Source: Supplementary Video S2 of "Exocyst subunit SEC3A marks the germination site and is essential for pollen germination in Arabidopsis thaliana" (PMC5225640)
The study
The authors examine what SEC3A does in Arabidopsis thaliana pollen. SEC3A is a subunit of the exocyst, a protein complex that tethers secretory vesicles to the plasma membrane. They use a T-DNA insertion mutant, rescue constructs and imaging of a tagged protein.

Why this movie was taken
It is part of the description of where SEC3A is in living pollen over time. Pollen grains carry SEC3A fused to GFP, expressed from the pollen-specific LAT52 promoter (pLAT52:SEC3A-GFP), and were placed in liquid germination medium. The plants are probably wild type (Col-0), but the movie's own caption does not state the background. Green is SEC3A-GFP; no other marker is shown. There is a single panel, with two pollen grains in view, imaged on a spinning-disc confocal microscope (488 nm excitation). The frame interval and total duration are not given and no clock is printed. Many frames of the file are repeats (725 frames, about 55 distinct). A white scale bar is drawn, but its length is not stated.

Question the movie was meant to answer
Where is SEC3A-GFP within each pollen grain, and does its distribution or the shape of the grain change over time?

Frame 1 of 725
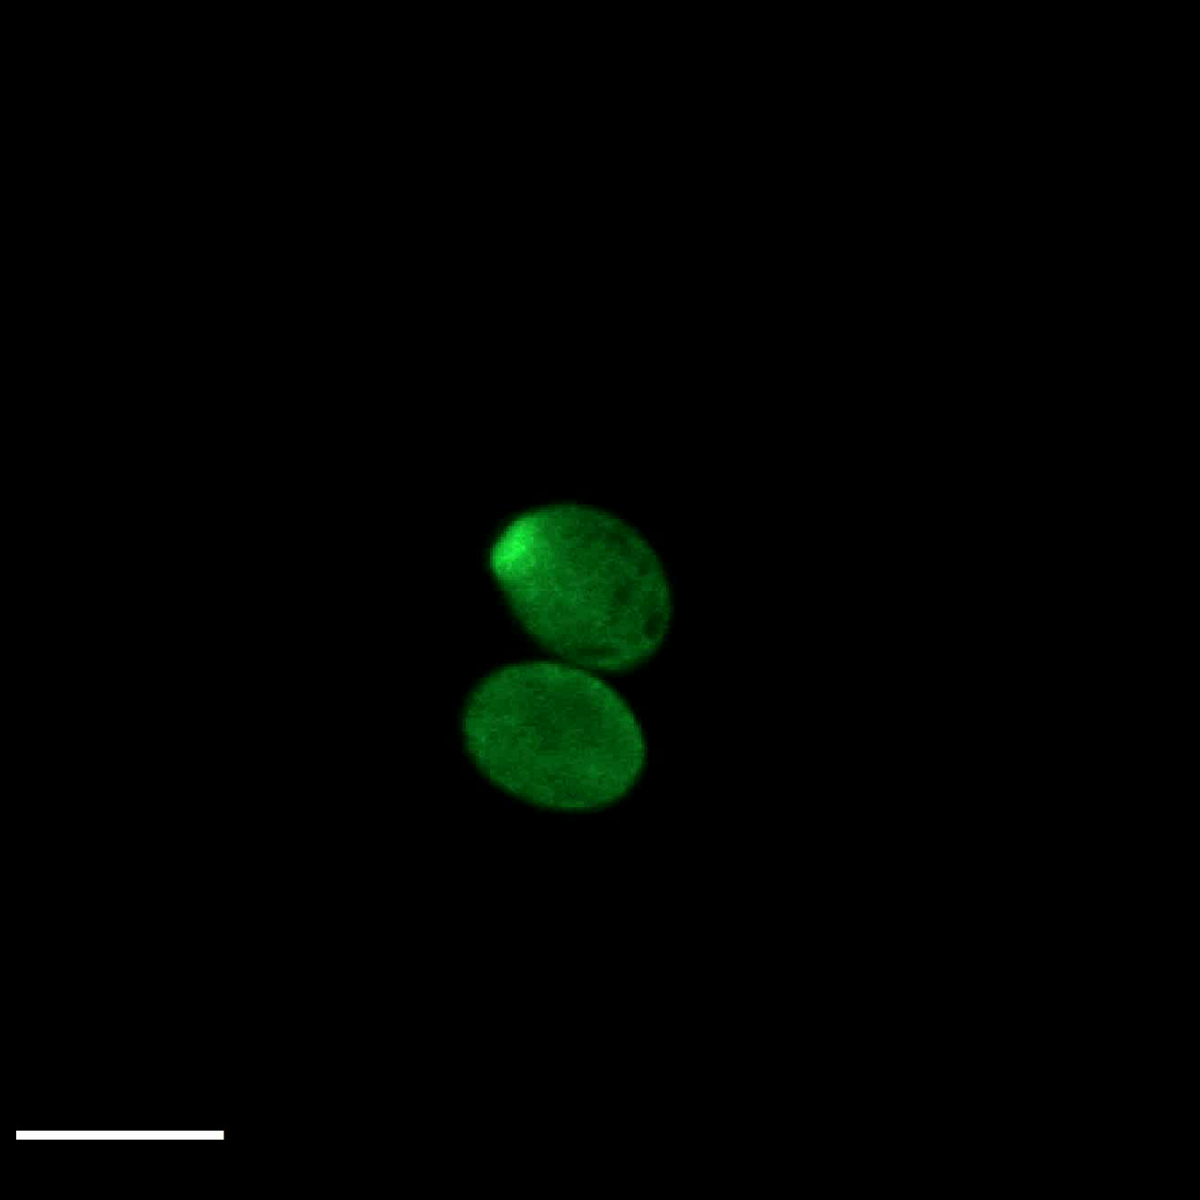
Each Arabidopsis pollen grain is a large vegetative cell carrying the sperm cells inside a tough wall. Once hydrated, it must choose one site on its surface, aim secretion there and push out a pollen tube. Golgi-derived vesicles bring membrane and wall material such as pectin, and the exocyst tethers them to the plasma membrane before fusion. In yeast and other systems, SEC3 binds the membrane lipid PIP2 and Rho-type GTPases, so it could help mark where vesicles dock. LAT52 drives expression in the vegetative cell, so SEC3A-GFP shows where that cell places this subunit, though probably not at its native level.

The two grains are already in different states. The upper one is polarized: SEC3A-GFP is concentrated in a cap at one slightly tapered end, grading into a weaker cytoplasmic pool. Probably this is a prospective germination site being prepared for secretion, but no tube has emerged. The darker patches at its opposite end exclude the protein and may be vacuoles or other organelles. The lower grain holds SEC3A-GFP almost evenly through its cytoplasm, with no dominant pole, so it serves as an unpolarized comparison. The movie can now test whether the cap persists and whether outgrowth follows there.

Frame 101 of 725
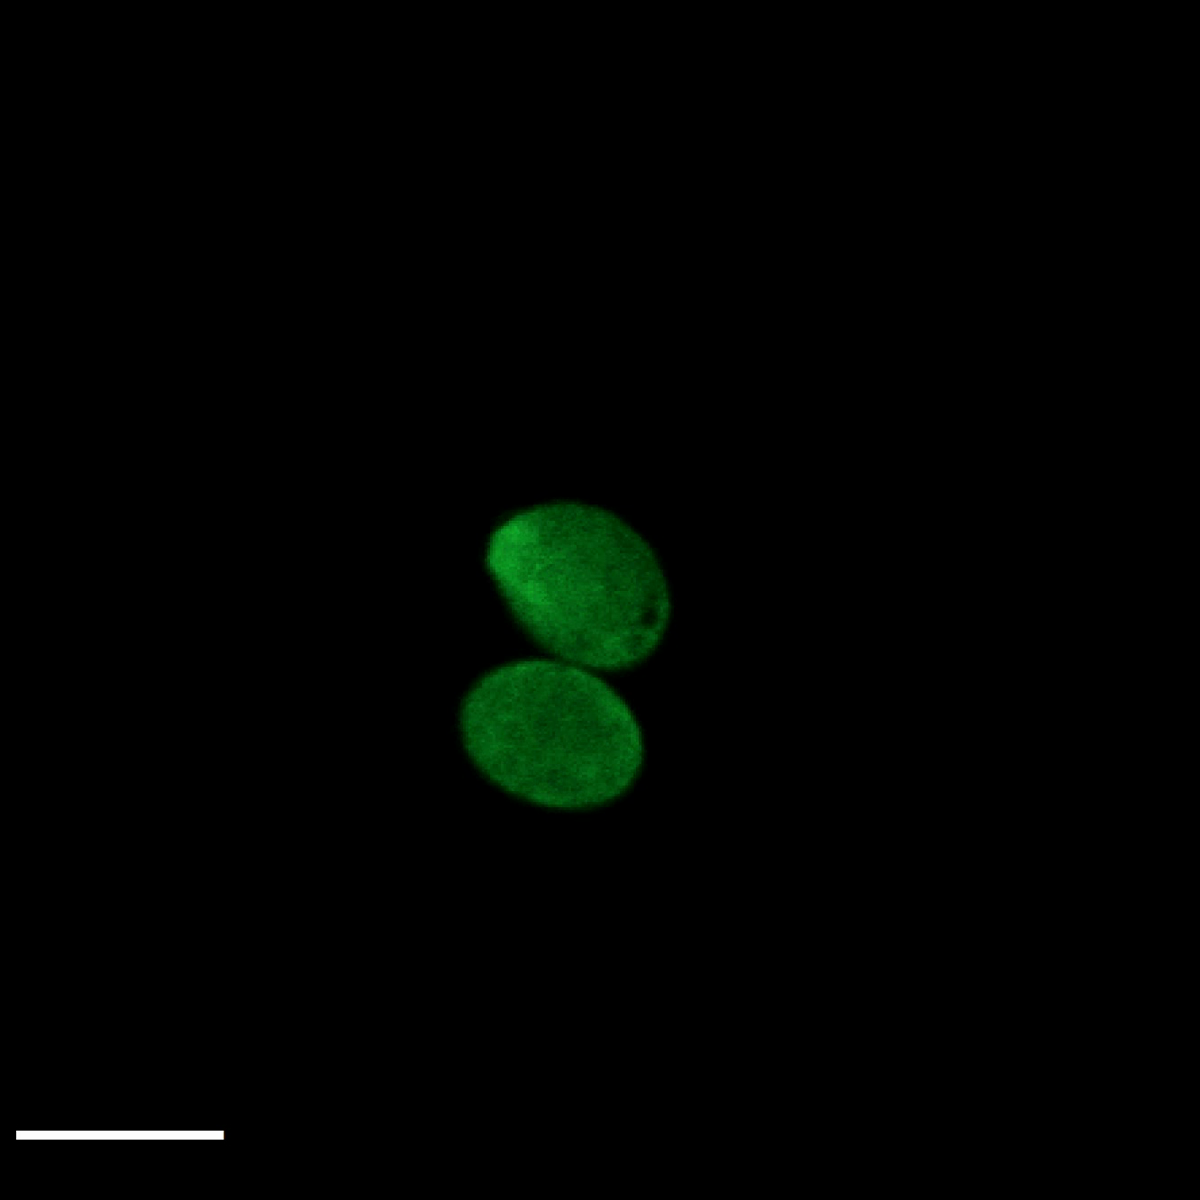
The upper grain is loosening its hold on the polar pool of SEC3A before any tube has formed. The cap stays compact for roughly the first two thirds of the interval, then weakens quickly and broadens into a shallow gradient that runs along the flank facing the lower grain. A cap that spreads this way is probably held by reversible binding, with SEC3A cycling between the cortex and the cytoplasm, so polarity lasts only while local Rho GTPase or PIP2 signals, or vesicle delivery, keep recruiting it. Bleaching is an unlikely cause, because the lower grain keeps its signal, but a small focal shift could contribute. The excluded compartments at the opposite end also rearrange, as expected if the cytoplasm is moving.

The lower grain stays nearly uniform, with a faint patch near one edge that fades again, too weak to call a chosen site. Neither grain bulges, so SEC3A enrichment has not yet led to germination here.

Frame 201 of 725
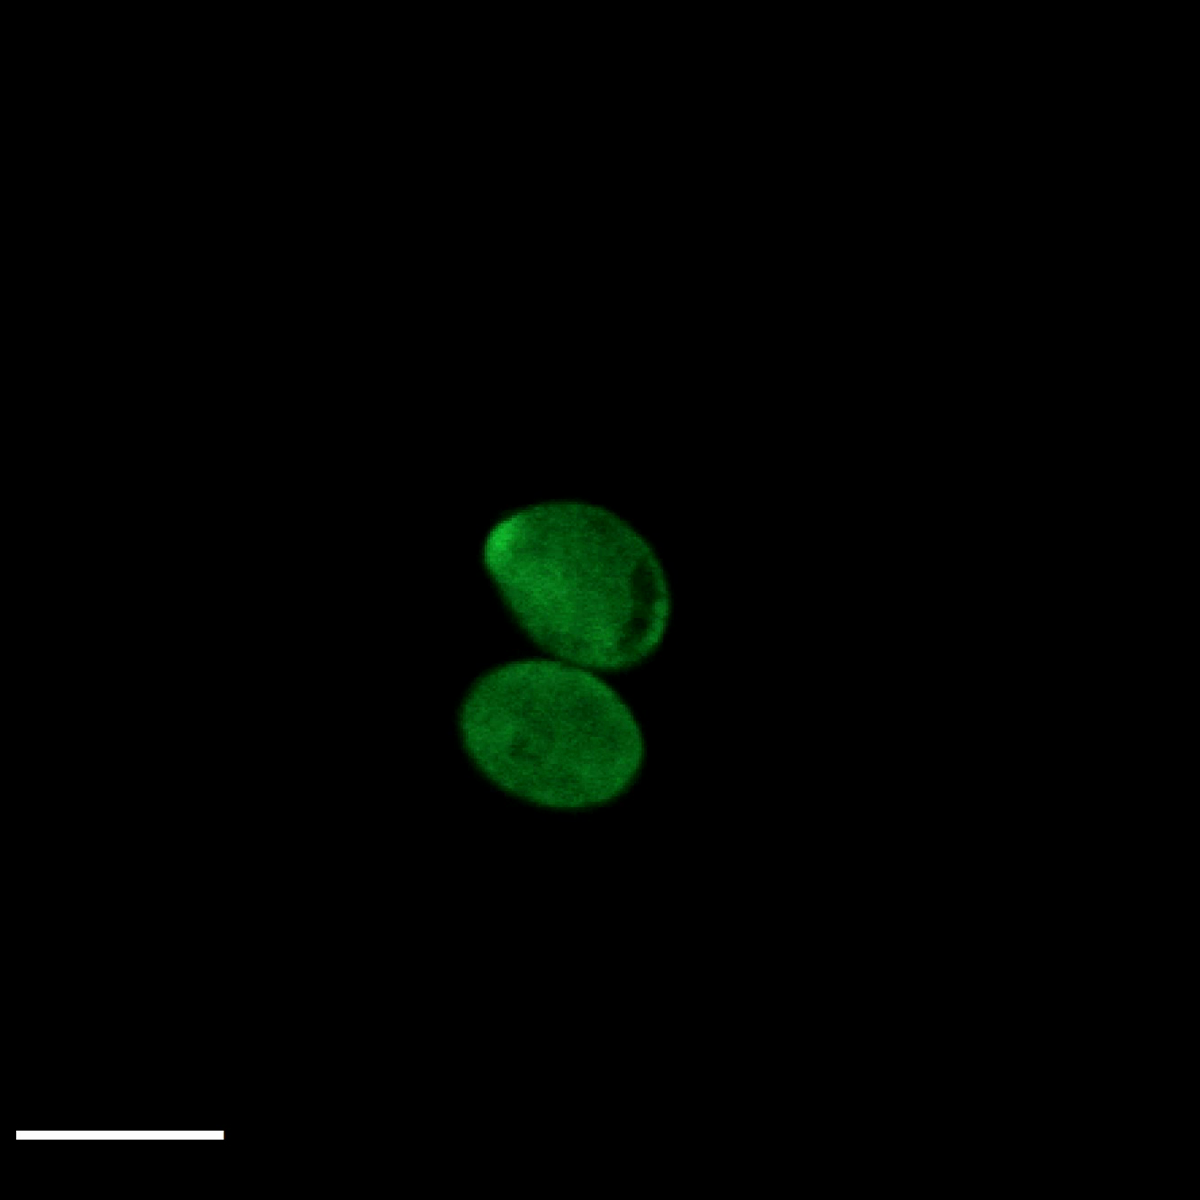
The upper grain gathers SEC3A back into a tighter cap at the same tapered end, but only partly. The cap is already tightening in the first third of the interval and ends as a compact patch against the cortex, at about 2.1 times the lower grain's level, up from 1.9 but well short of the 2.9 at the start. Because this end never stopped being the richest in SEC3A, the site was weakened, not erased, and a surviving cortical domain explains the recovery more simply than a stored memory would. Rho GTPase activators do collect at the Arabidopsis germination site before outgrowth (PMC12043234), so such a domain is plausible. A weaker SEC3A band persists along the flank facing the lower grain, so part of the spread pool hasn't returned. The tapered end isn't clearly changing shape, so germination hasn't begun.

At the opposite end, the compartments that exclude SEC3A enlarge into a crescent, leaving a thin cytoplasmic rim. If these are vacuoles, their expansion would fit cytoplasm being displaced toward the pole, though reorganization or a focal change could look similar. The lower grain gains only a faint internal excluded patch and still has no SEC3A pole.

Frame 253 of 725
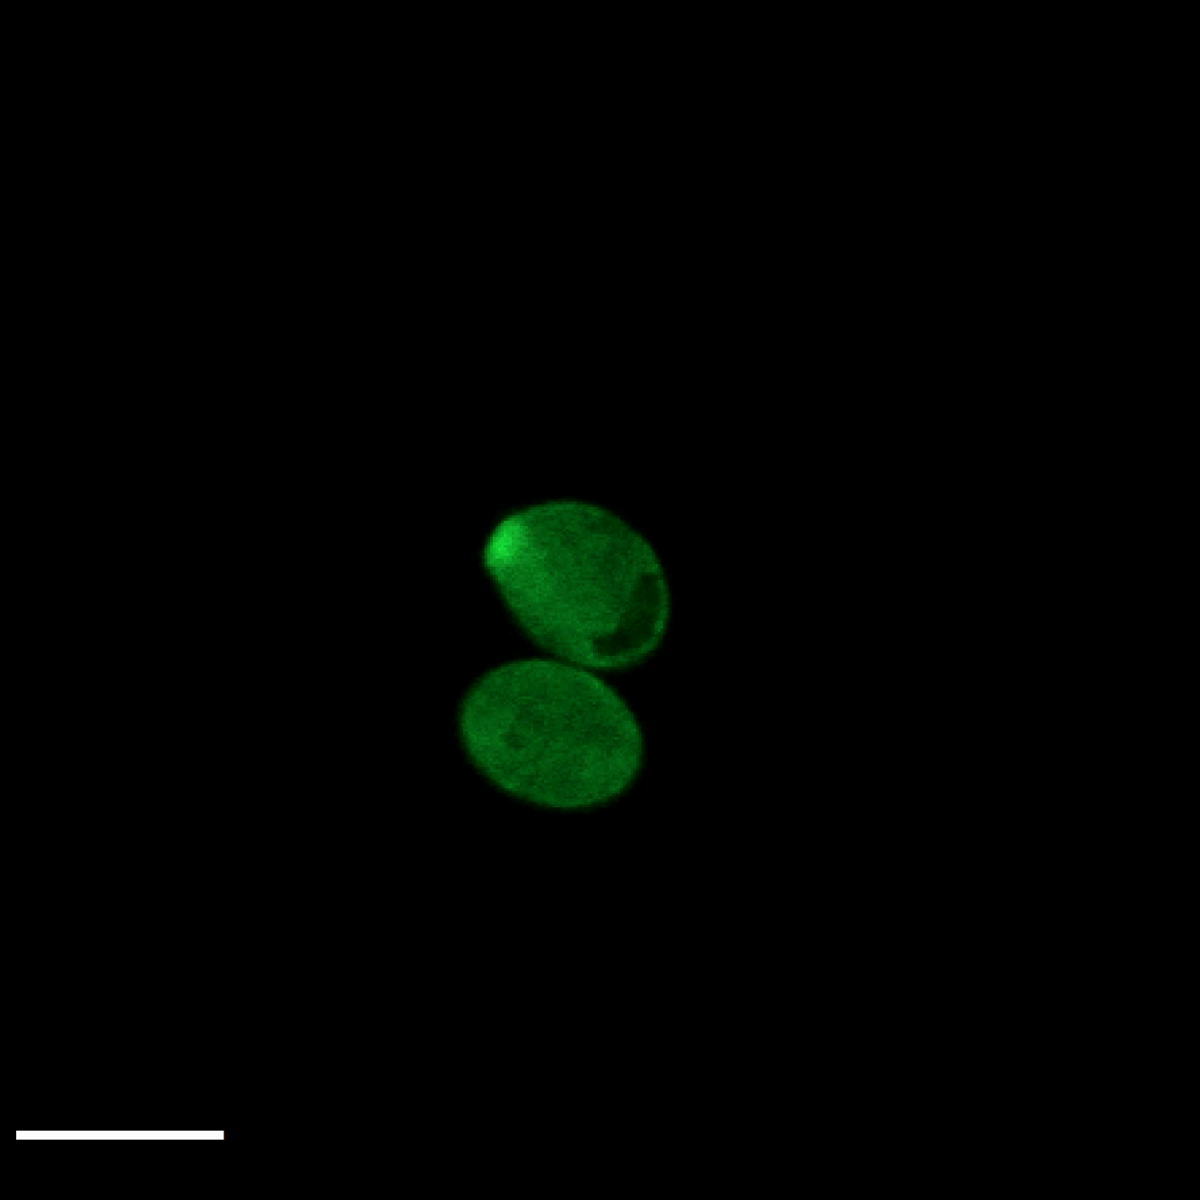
The upper grain is strengthening the same pole. SEC3A builds up at the tapered end in two steps and finishes at about 2.7 times the lower grain's level, close to its level at the start of the movie, in a compact cap that reaches slightly into the cytoplasm beneath the cortex. That depth suggests it includes SEC3A on vesicles or in a local cytoplasmic pool as well as at the plasma membrane, though this resolution cannot separate them. The flank cytoplasm keeps much the same level relative to the lower grain, so the movie doesn't show which pool supplies the cap.

At the opposite end, the two excluded patches become one continuous crescent early on, which then thickens inward. Vacuoles fusing and swelling would explain this and could help push cytoplasm toward the pole; in other Arabidopsis pollen a large vacuole forms opposite the germination site, although there it appears with tube growth (PMC4404733). Compartments sliding into the focal plane could look the same. The grain's outline barely changes, so SEC3A is still concentrating ahead of any visible outgrowth. The lower grain's small excluded patch fades and returns slightly displaced, probably moving cytoplasm, without a pole forming.

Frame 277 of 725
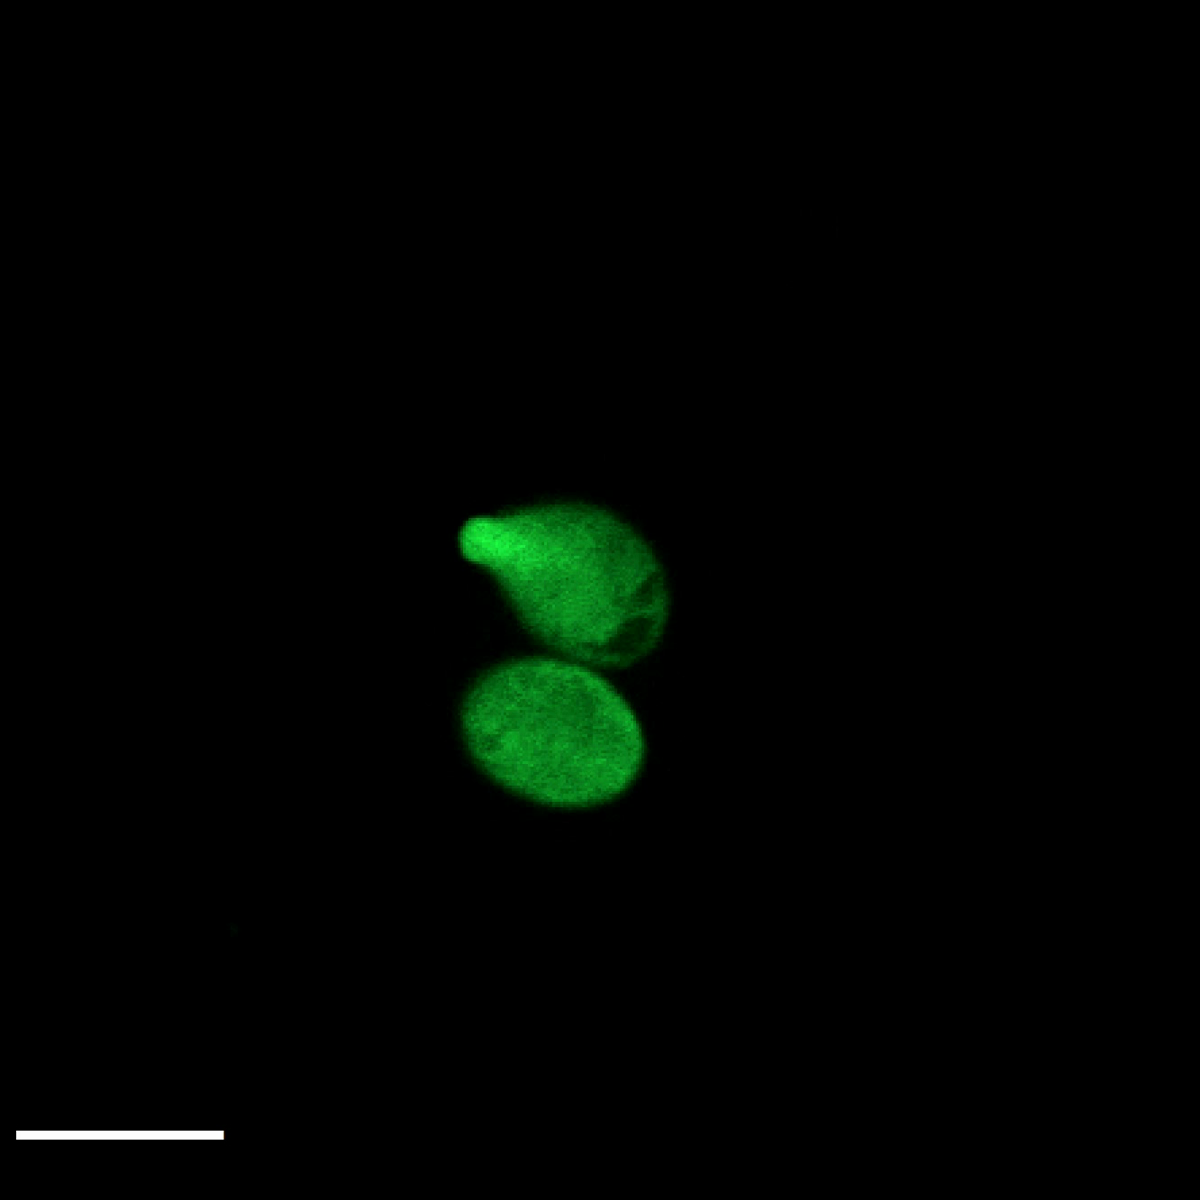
The upper grain has germinated: its wall has yielded at the pole where SEC3A had gathered, and a short, blunt tube now protrudes there, adding about a tenth to the grain's length. The outgrowth itself isn't shown. Tube and neck appear in one step, together with a 1.6-fold brightening of both grains, so recording was probably interrupted or its settings changed here, and the time needed to form the tube is unknown. Outgrowth from that end supports reading the cap as the chosen germination site, although it doesn't show that SEC3A is required. The rest of the grain keeps its outline, so expansion is local, probably because turgor pushes out wall that focused secretion is softening and extending.

SEC3A fills the bulge and grades back into the grain as a wedge, rather than lining only the tip membrane. This probably reflects vesicle-rich cytoplasm in the new tube along with SEC3A bound at the cortex. Compared with the unpolarized grain, the pole is less enriched than the cap was, about 1.8 against 2.7 times, so the brighter signal can't be read as more protein.

At the rear, the excluded crescent is now divided into smaller compartments by strands of cytoplasm. Because of the break, this can't be tied to the moment of outgrowth. The lower grain remains unpolarized and oval.

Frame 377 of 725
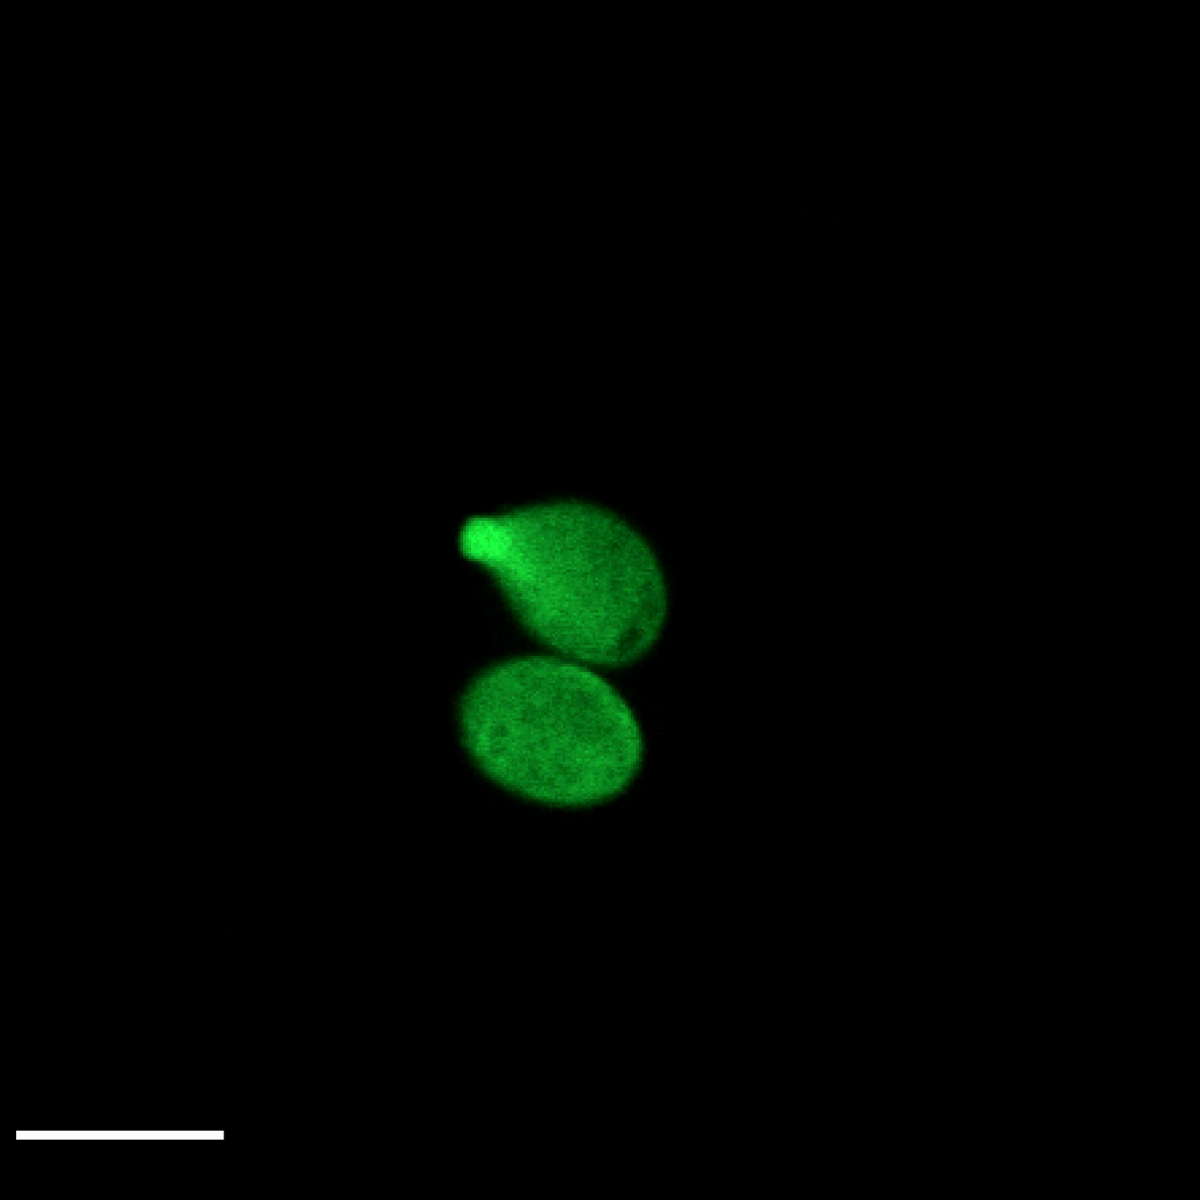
The new tube isn't elongating: its blunt tip holds the same position throughout, although SEC3A stays concentrated inside it. A bulging phase before rapid tip growth is normal in Arabidopsis pollen (PMC4404733), so the cell may still be building up tip wall and vesicle supply. How fast the bulge formed is unknown, because its emergence wasn't recorded, so this may be a pause after sudden yielding or a stretch of uniformly slow growth. Either way, SEC3A enrichment isn't enough by itself to drive steady elongation here.

Over the interval SEC3A rises modestly in the tube, from about 1.6 to 1.7 times the lower grain's level, with a weaker trail along the flank facing the lower grain. The middle of the grain keeps its level, so the movie doesn't show the tube filling at its expense. Continued recruitment or trapping of vesicle-rich cytoplasm would fit.

At the rear, cytoplasm containing SEC3A fills in and the excluded compartments shrink, mostly late, with no matching tube advance. That weakens a simple link between vacuole swelling and outgrowth, though compartments may have left the focal plane. The lower grain only shifts its small excluded patch and remains unpolarized.

